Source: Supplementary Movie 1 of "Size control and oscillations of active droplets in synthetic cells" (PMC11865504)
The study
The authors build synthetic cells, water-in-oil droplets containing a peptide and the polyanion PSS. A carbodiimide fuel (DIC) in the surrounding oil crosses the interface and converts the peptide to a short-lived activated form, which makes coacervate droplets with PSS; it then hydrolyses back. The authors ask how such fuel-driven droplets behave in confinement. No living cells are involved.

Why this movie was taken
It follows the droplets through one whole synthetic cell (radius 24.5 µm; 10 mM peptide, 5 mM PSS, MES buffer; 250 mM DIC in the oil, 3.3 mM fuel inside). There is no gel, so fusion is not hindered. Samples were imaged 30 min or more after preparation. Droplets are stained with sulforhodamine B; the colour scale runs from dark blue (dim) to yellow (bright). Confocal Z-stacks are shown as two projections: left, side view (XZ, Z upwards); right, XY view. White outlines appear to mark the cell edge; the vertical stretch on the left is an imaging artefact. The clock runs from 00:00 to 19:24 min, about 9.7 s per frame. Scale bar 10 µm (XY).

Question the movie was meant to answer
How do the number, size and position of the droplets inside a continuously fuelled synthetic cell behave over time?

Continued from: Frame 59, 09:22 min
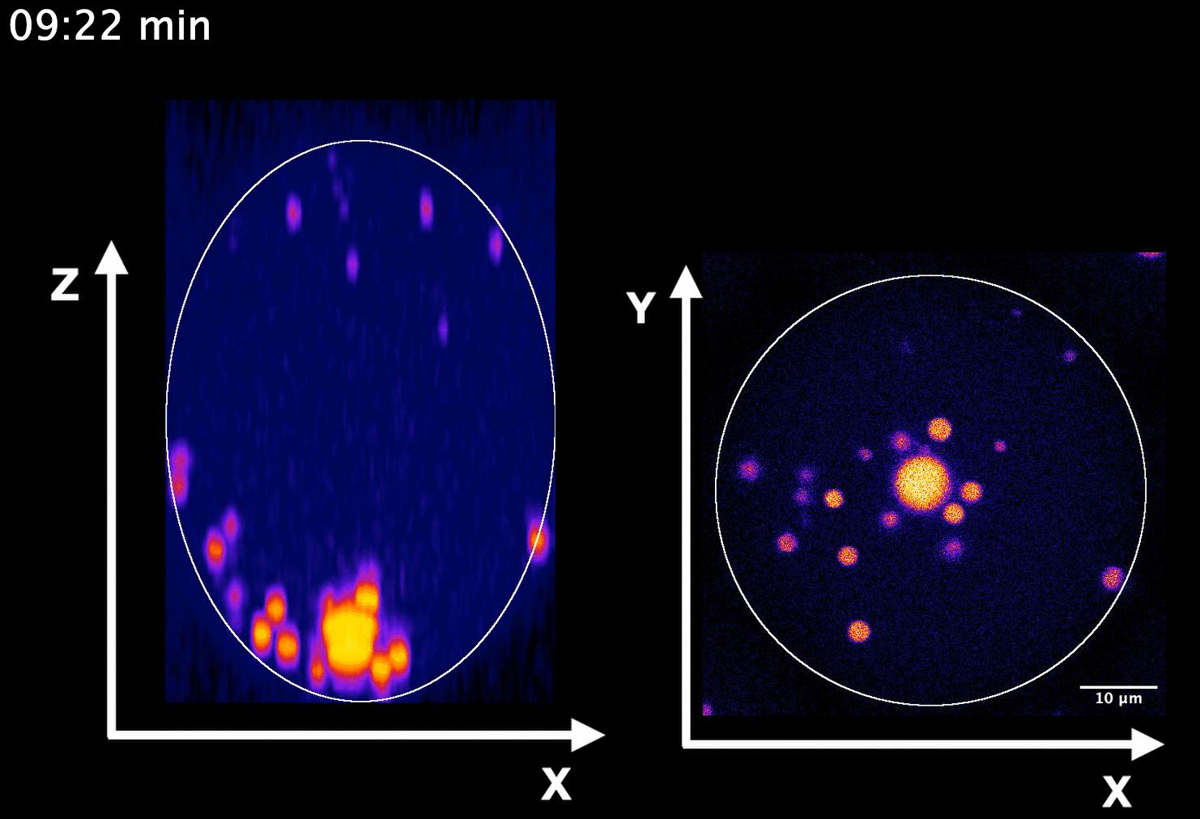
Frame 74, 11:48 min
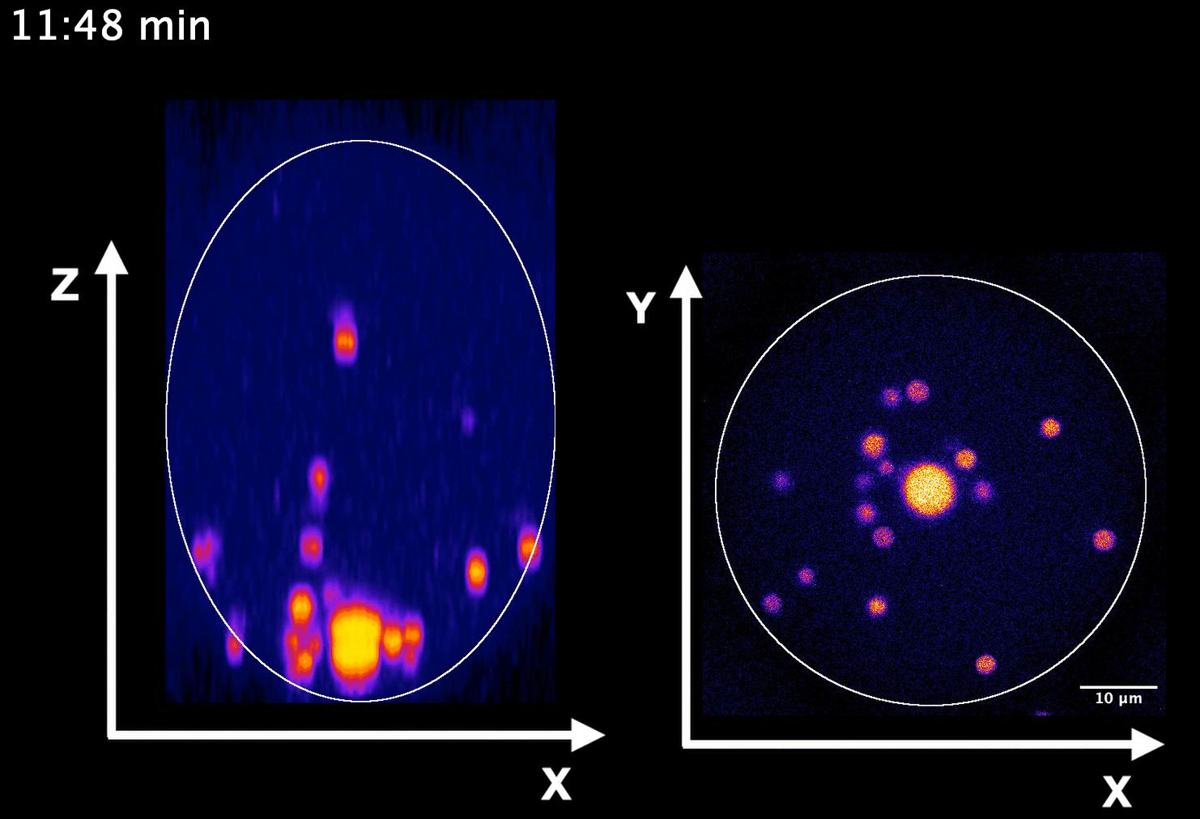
The synthetic cell runs through a further cycle of condensation, settling and fusion, which keeps its population near steady state. The droplets seen high up at 09:22 first sink only about 3 µm in 20 s, then roughly 10–14 µm in the next 30 s, brightening on the way. This supports growth by uptake of activated peptide, with larger droplets settling faster. They leave the upper third empty at 10:11, yet faint new droplets are scattered through the upper half by 10:40. That gap of about 78 s again fits the proposed rhythm.

At the bottom, the largest droplet shrinks from about 6.9 to 5.6 µm by 11:09, losing nearly half its volume, probably through deactivation. A small droplet bulges from its edge at 11:19. A larger neighbour of nearly 4 µm presses against it at 11:38 and is gone at 11:48, when the largest is round and about 6.6 µm wide, close to the sum of the two volumes. Fusion has again restored it in a step.

The count rises to the low or mid-twenties, then falls to about 18 as the upper third nearly empties again. Fusion probably explains part of this loss, dissolution the rest.

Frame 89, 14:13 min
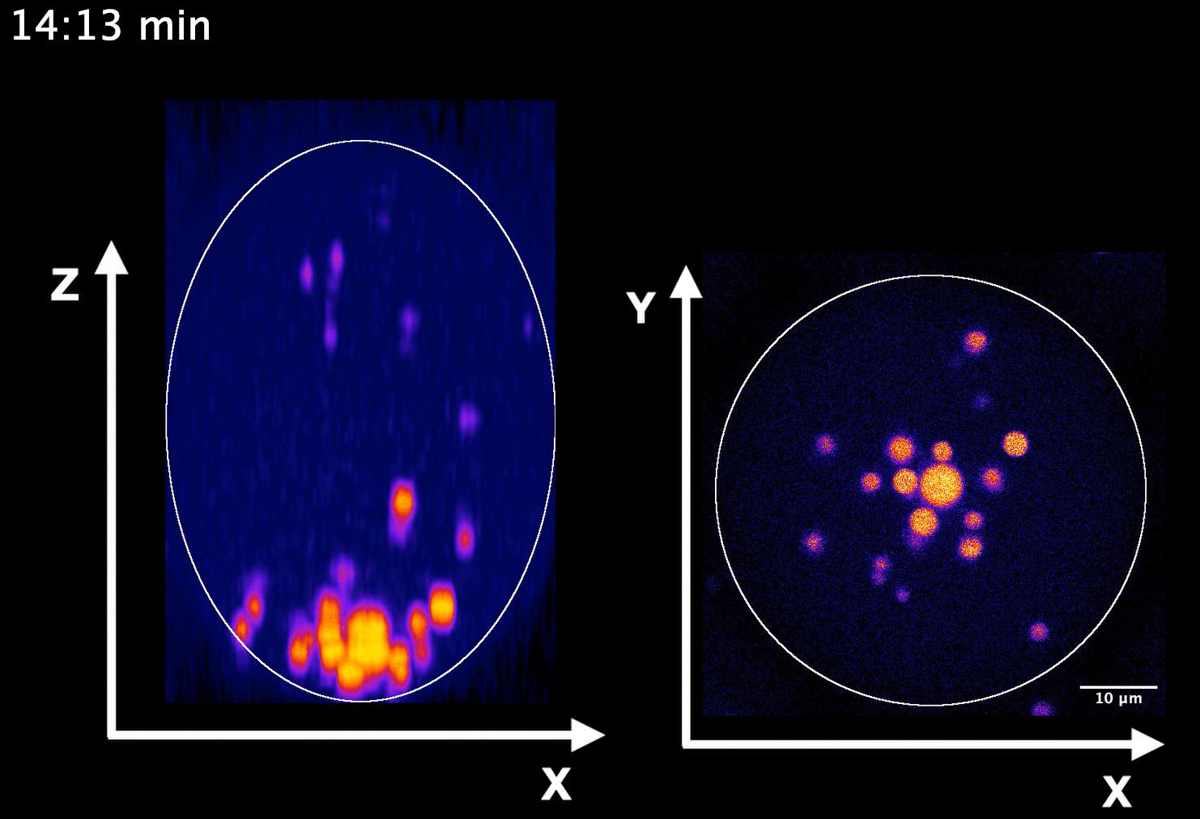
The synthetic cell now lets its largest droplet decline while smaller ones thrive: it shrinks from about 6.6 to 5.6 µm, losing roughly 40% of its volume. No fission is visible, so deactivation probably outpaces its uptake and fusion. Several neighbours reach 3–4 µm, making the size distribution more even; they may be capturing activated peptide that the largest could otherwise absorb.

Fusion still occurs among these neighbours. At 12:17 a settling droplet hangs just above another beside the largest, and by 12:36 a single, bigger droplet of about 4 µm occupies that spot.

Nucleation continues in separate waves. One in the upper half at 12:17 sinks about 8 µm per 20 s and empties the upper third by 12:36. Fresh specks appear near the top from 12:56, before that wave has reached the pool, and have sunk clear of the upper third by 13:44; another set follows from 13:54 and is still high up at 14:13. The spacing of about 60 s is a little shorter than before, but the upper third empties completely between waves, so the rhythm persists and keeps the count near 20.

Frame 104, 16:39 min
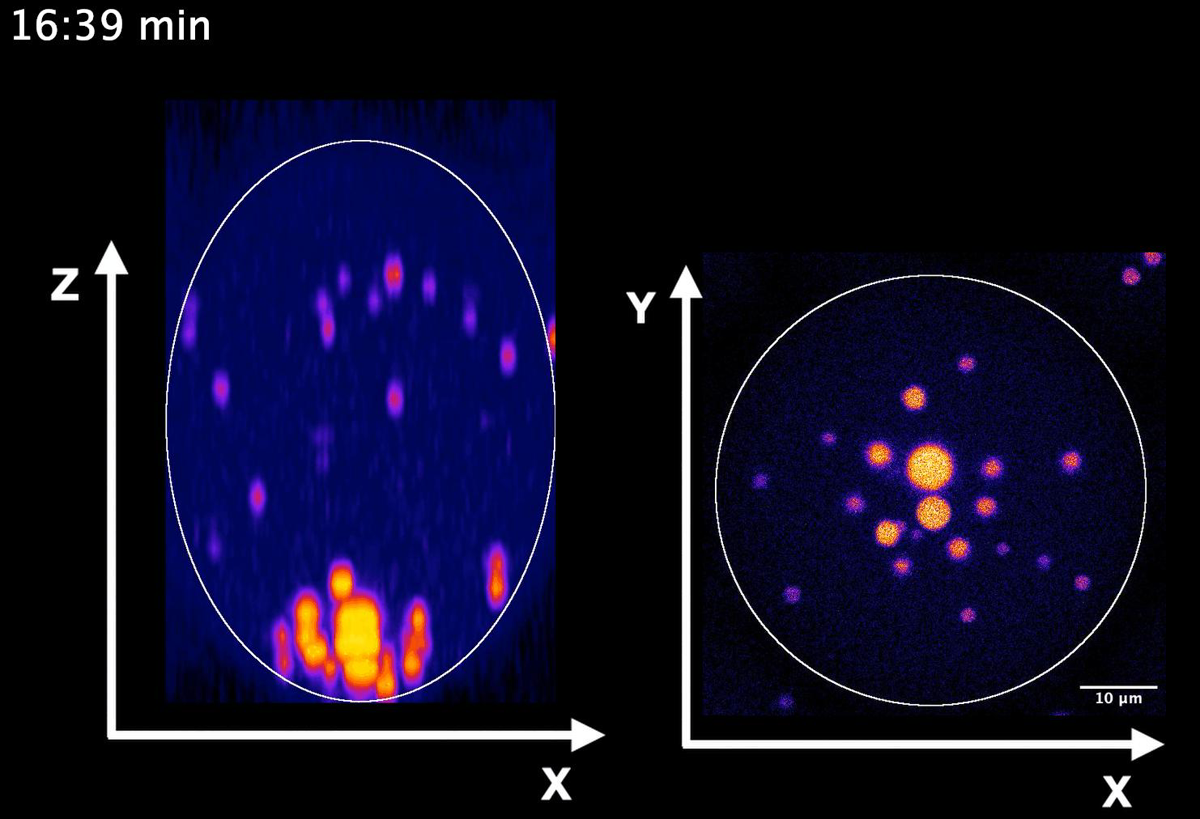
The synthetic cell reverses the decline of its largest droplet, which regrows from about 5.3 to 6 µm, regaining over a third of its volume. At 15:11 a neighbour of more than 4 µm presses against it; at 15:21 that neighbour is gone and the largest is wider by about the amount their fusion would add, though no merging neck is resolved. A second neighbour above 4 µm now lies against it.

The settling cohort, which first appeared near the top at 15:02, gives clearer evidence for uptake. Five droplets just above mid-height at 15:31 sink 7 µm or so in 19 s, then about 9 µm in the next 19 s, several brightening while staying separate. Activated peptide probably feeds them individually.

Once they have left the upper third, specks appear high up at 16:09, about 67 s after the previous onset, and become an arch of droplets by 16:39. The count dips from about 19 to 15, then reaches 21. The arch's dome-like shape may reflect fuel entering through the curved surface. One bright droplet at the wall in the side view lies beyond this cell in XY and is not part of the arch.

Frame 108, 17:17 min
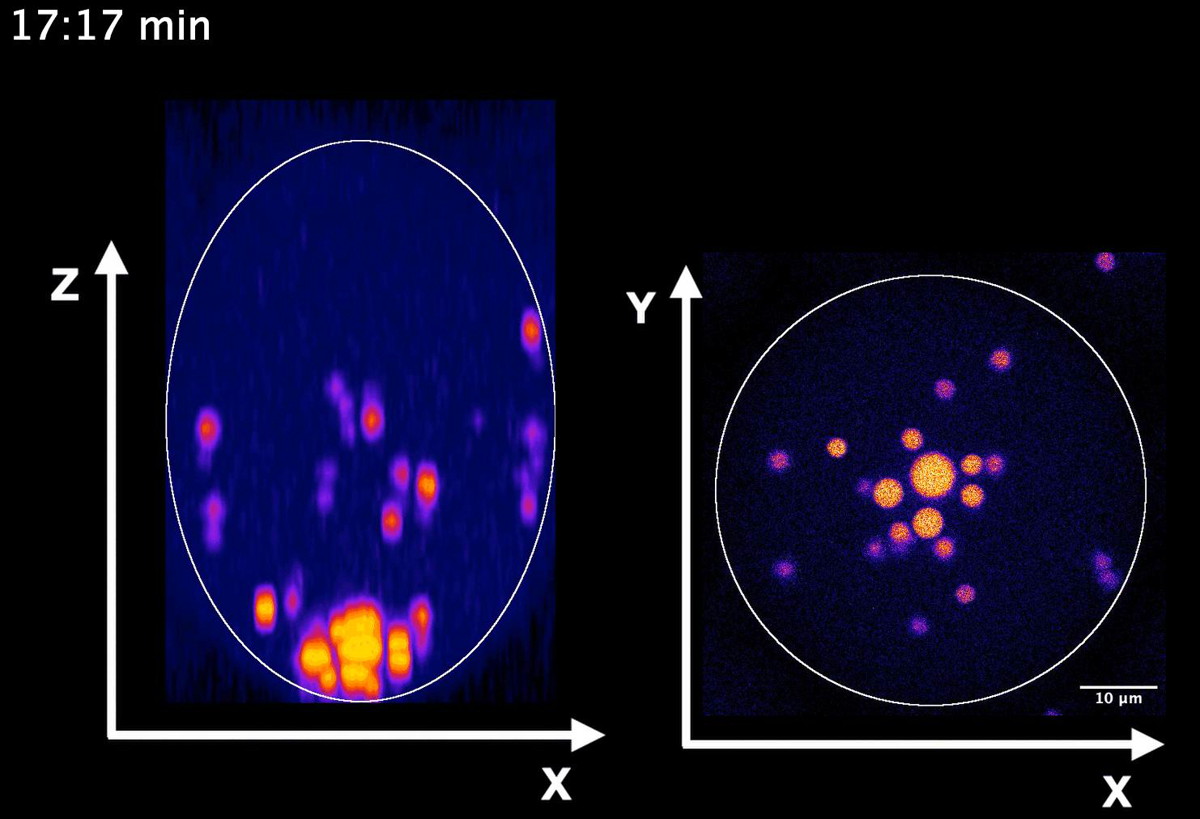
The synthetic cell drains its arch of young droplets without starting a visible new wave. Most sink about 10–13 µm in 38 s, ending near or below the midplane and leaving the upper third empty. The bright droplet high beside the wall lies outside this cell in the XY view and probably belongs to a neighbouring cell. Several sinking droplets brighten while apart, consistent with uptake of activated peptide.

Another droplet, however, slides about 10 µm inward along the lower wall, turning bright, dim, bright and then dimmer again, so Z-scan sampling alone can change apparent brightness, and earlier growth claims based on brightening are weaker.

At the bottom, the largest droplet holds near 6 µm and its 4 µm neighbour remains separate, despite touching it in projection at 16:39. Closeness therefore does not guarantee prompt fusion; the two may sit at different heights. The count stays near 20, suggesting that formation, fusion and deactivation still roughly balance.

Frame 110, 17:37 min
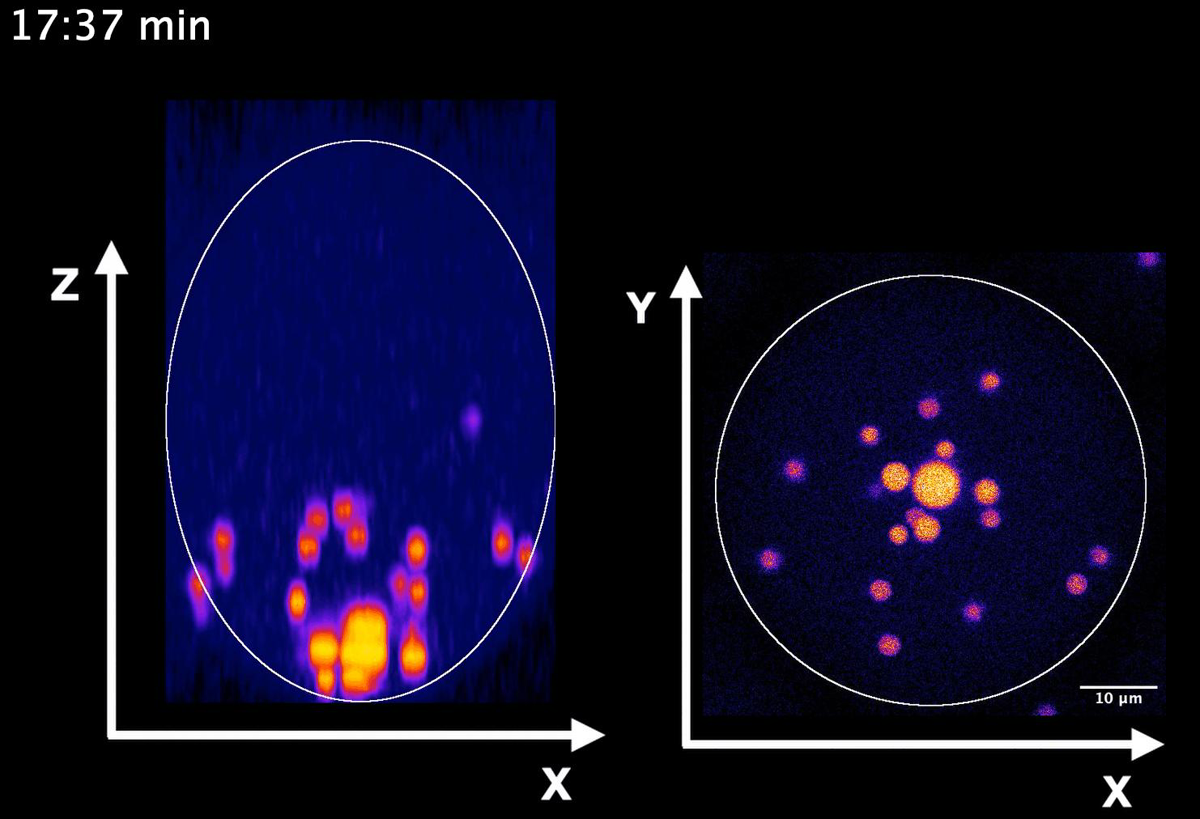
The synthetic cell completes the settling of its latest cohort and shows no replacement yet. Droplets that hung near the midplane at 17:17 sink about 10 µm in 20 s, faster than in the preceding interval, and now form a loose dome above the bottom pool. Droplets near the wall and in the interior descend at similar rates, consistent with dense droplets settling as they grow, although shared internal flow could contribute. The only speck left higher up matches a droplet outside the cell in XY, so it is not evidence of new nucleation.

The largest droplet widens from about 5.7 to 6.1 µm at 17:27 and shifts toward a neighbour of about 4 µm, whose place is taken by smaller droplets in the same frame. The gain is close to that neighbour's volume, so delayed fusion is the likely cause, though no neck is resolved. Another 4 µm neighbour stays separate, and the count stays near 19.

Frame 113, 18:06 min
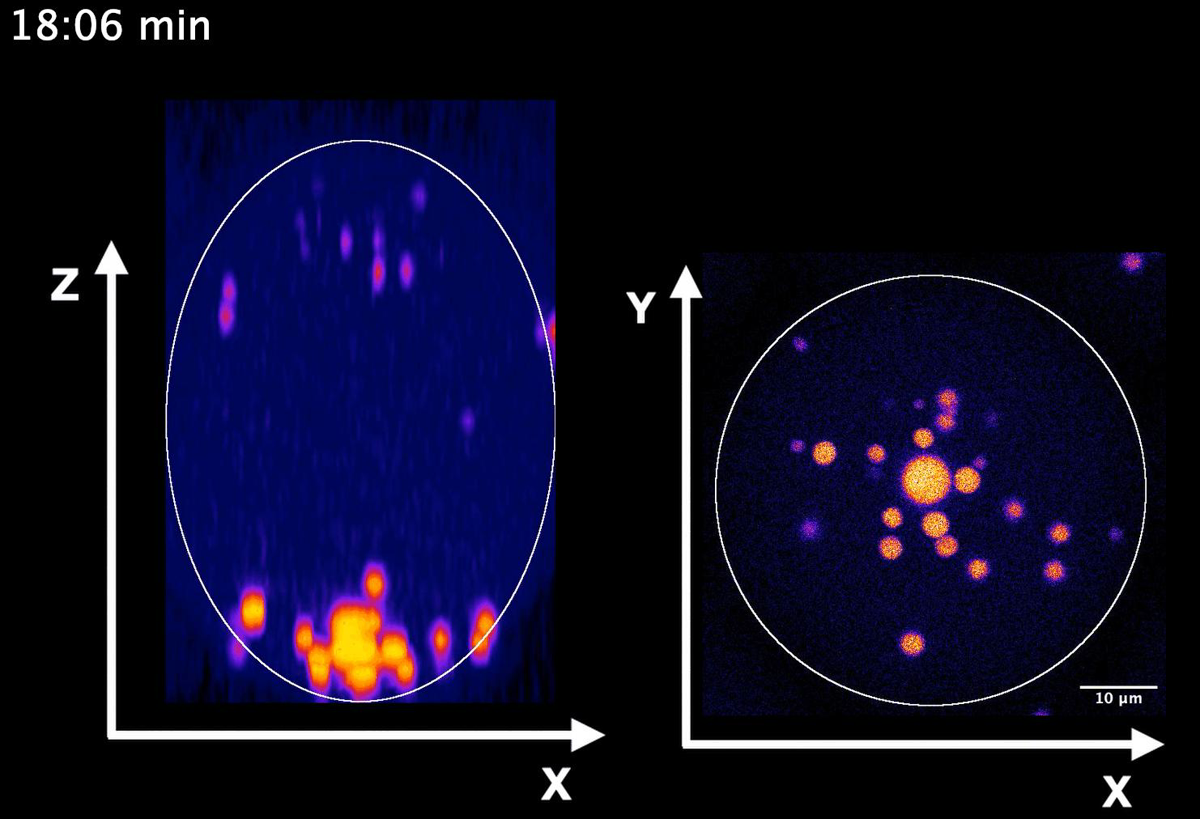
The synthetic cell captures its clearest fusion yet, then starts another wave of condensation. At 17:47 the largest droplet turns briefly egg-shaped and shifts to where its roughly 4 µm neighbour sat; by 17:56 it is round again, as surface tension would make a merged liquid droplet. It ends near 6.5 µm, up from about 6.1 µm, roughly the sum of both volumes.

The settling cohort drops into the pool and along the lower wall, far from the top. There a lone faint speck at 17:47 becomes about eight in the upper third by 17:56, and a pair near the wall sinks a few micrometres by 18:06. Settled droplets probably stop drawing activated peptide from the upper cell, so its concentration there can climb back past the condensation threshold. The refill comes about 100 s after the last, again more irregular than a strict rhythm. The unmoving mid-height speck still matches the droplet outside the cell. The count rises into the mid-twenties.

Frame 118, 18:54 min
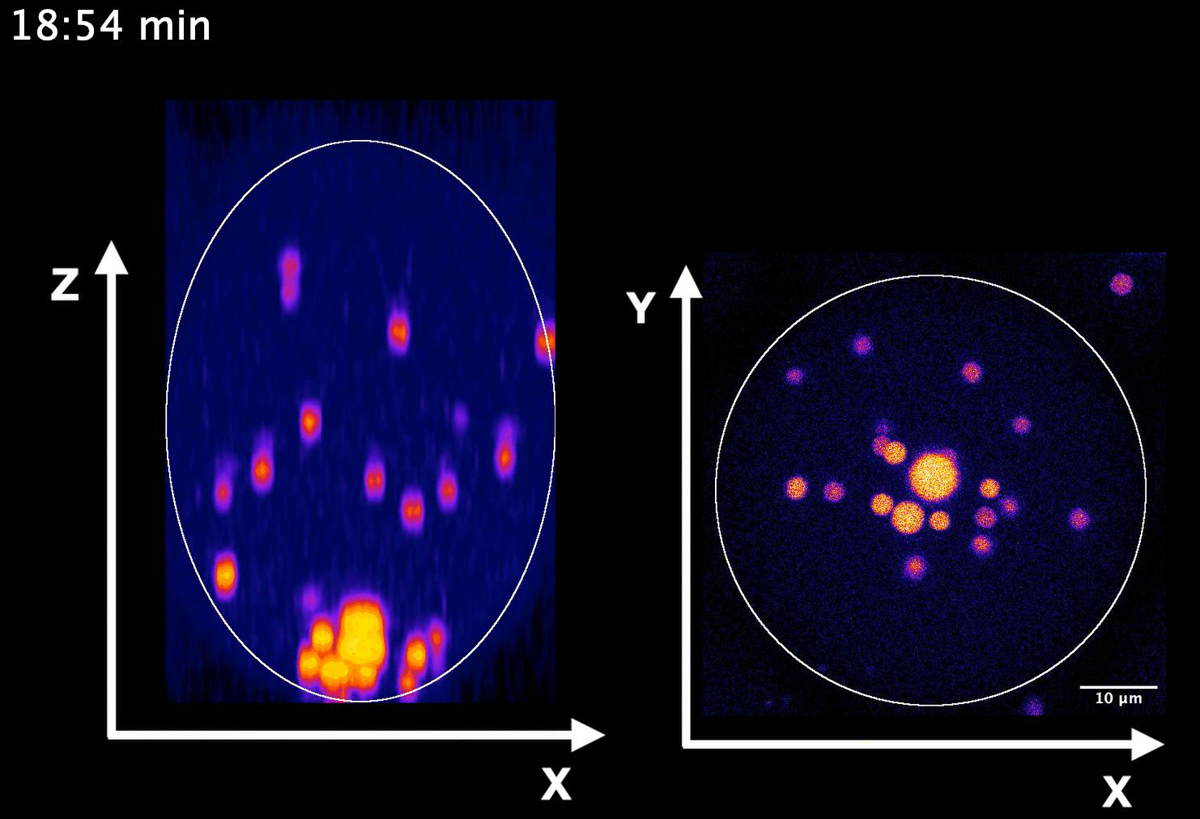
The synthetic cell consolidates its older droplets at the bottom while its latest cohort grows and settles. Outlying droplets move inward along the lower wall into a more compact pool. Beside the largest, two touching droplets at 18:06 are replaced by a single bigger one by 18:16, which ends near 4 µm, roughly as fusion would predict. Another neighbour pressed against the largest at 18:35 is gone by 18:45, yet the largest ends near 6.3 µm, close to its starting size. Fusion probably supplies material that deactivation removes, though neither merger shows a neck.

The young droplets sink about 11–16 µm between 18:25 and 18:54, at a roughly steady 4–5 µm every 10 s. Most look brighter while staying apart, consistent with uptake of activated peptide, although Z-scan sampling still affects brightness. One latecomer, visible near the top at 18:25, trails behind. No new wave follows, and the count falls from the mid-twenties to about 20, so losses temporarily exceed visible formation.

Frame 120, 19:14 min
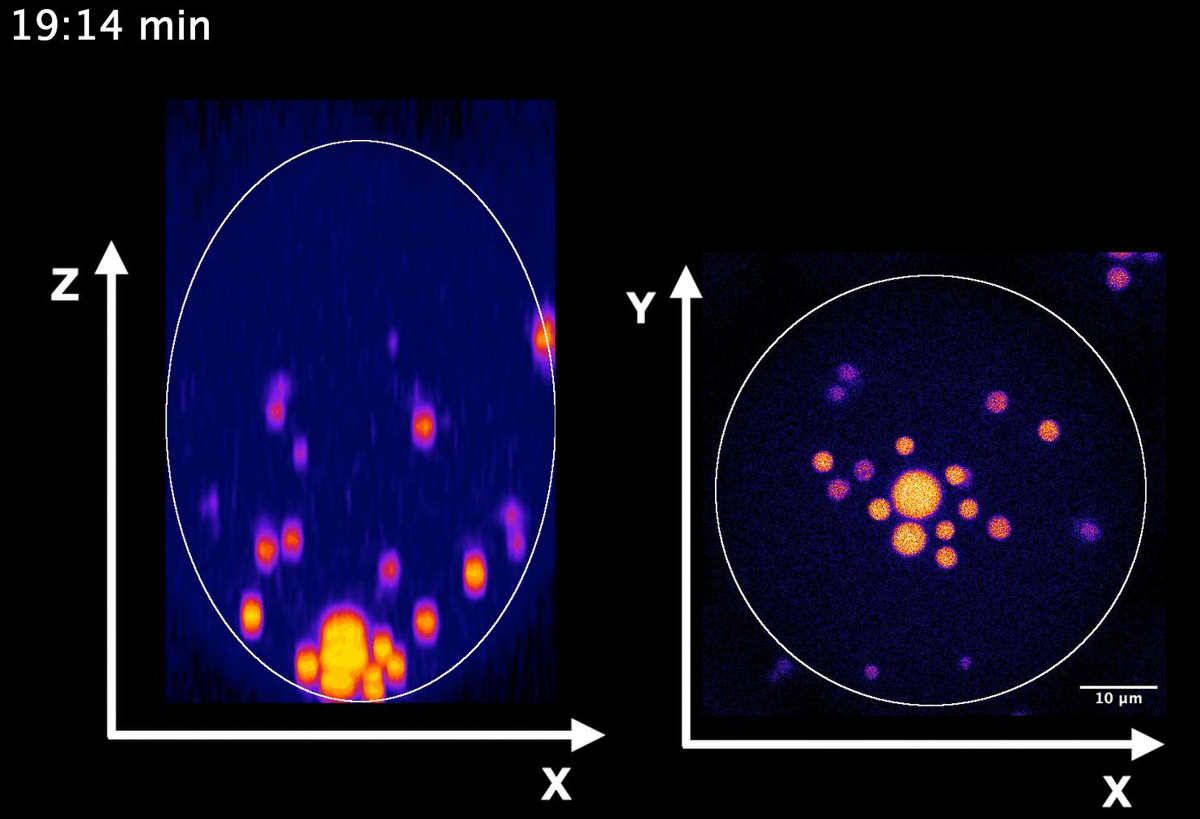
The synthetic cell catches another fusion in progress while its latest cohort settles. At 19:04 the largest droplet becomes egg-shaped, pointing toward the spot where a bright neighbour of nearly 3 µm sat at 18:54. By 19:14 it is round again, so surface tension probably reshapes the merged liquid within seconds. It is about 6.3 µm wide, as before the merger; so small a neighbour would add only about 0.2 µm, which deactivation or measurement error could hide. A second neighbour of about 4.5 µm stays separate.

The cohort sinks mostly 5–11 µm in 20 s. However, the dim, late droplet falls about 12 µm while a brighter one nearby falls only 8 µm, so the earlier claim that larger droplets settle faster is too simple; internal flow probably contributes.

The upper third empties, and no clear new wave follows. Of two faint specks low and near mid-height, one lies beyond the outline in XY and the other close inside it, so neither is firm evidence of new nucleation. The count stays near 19.

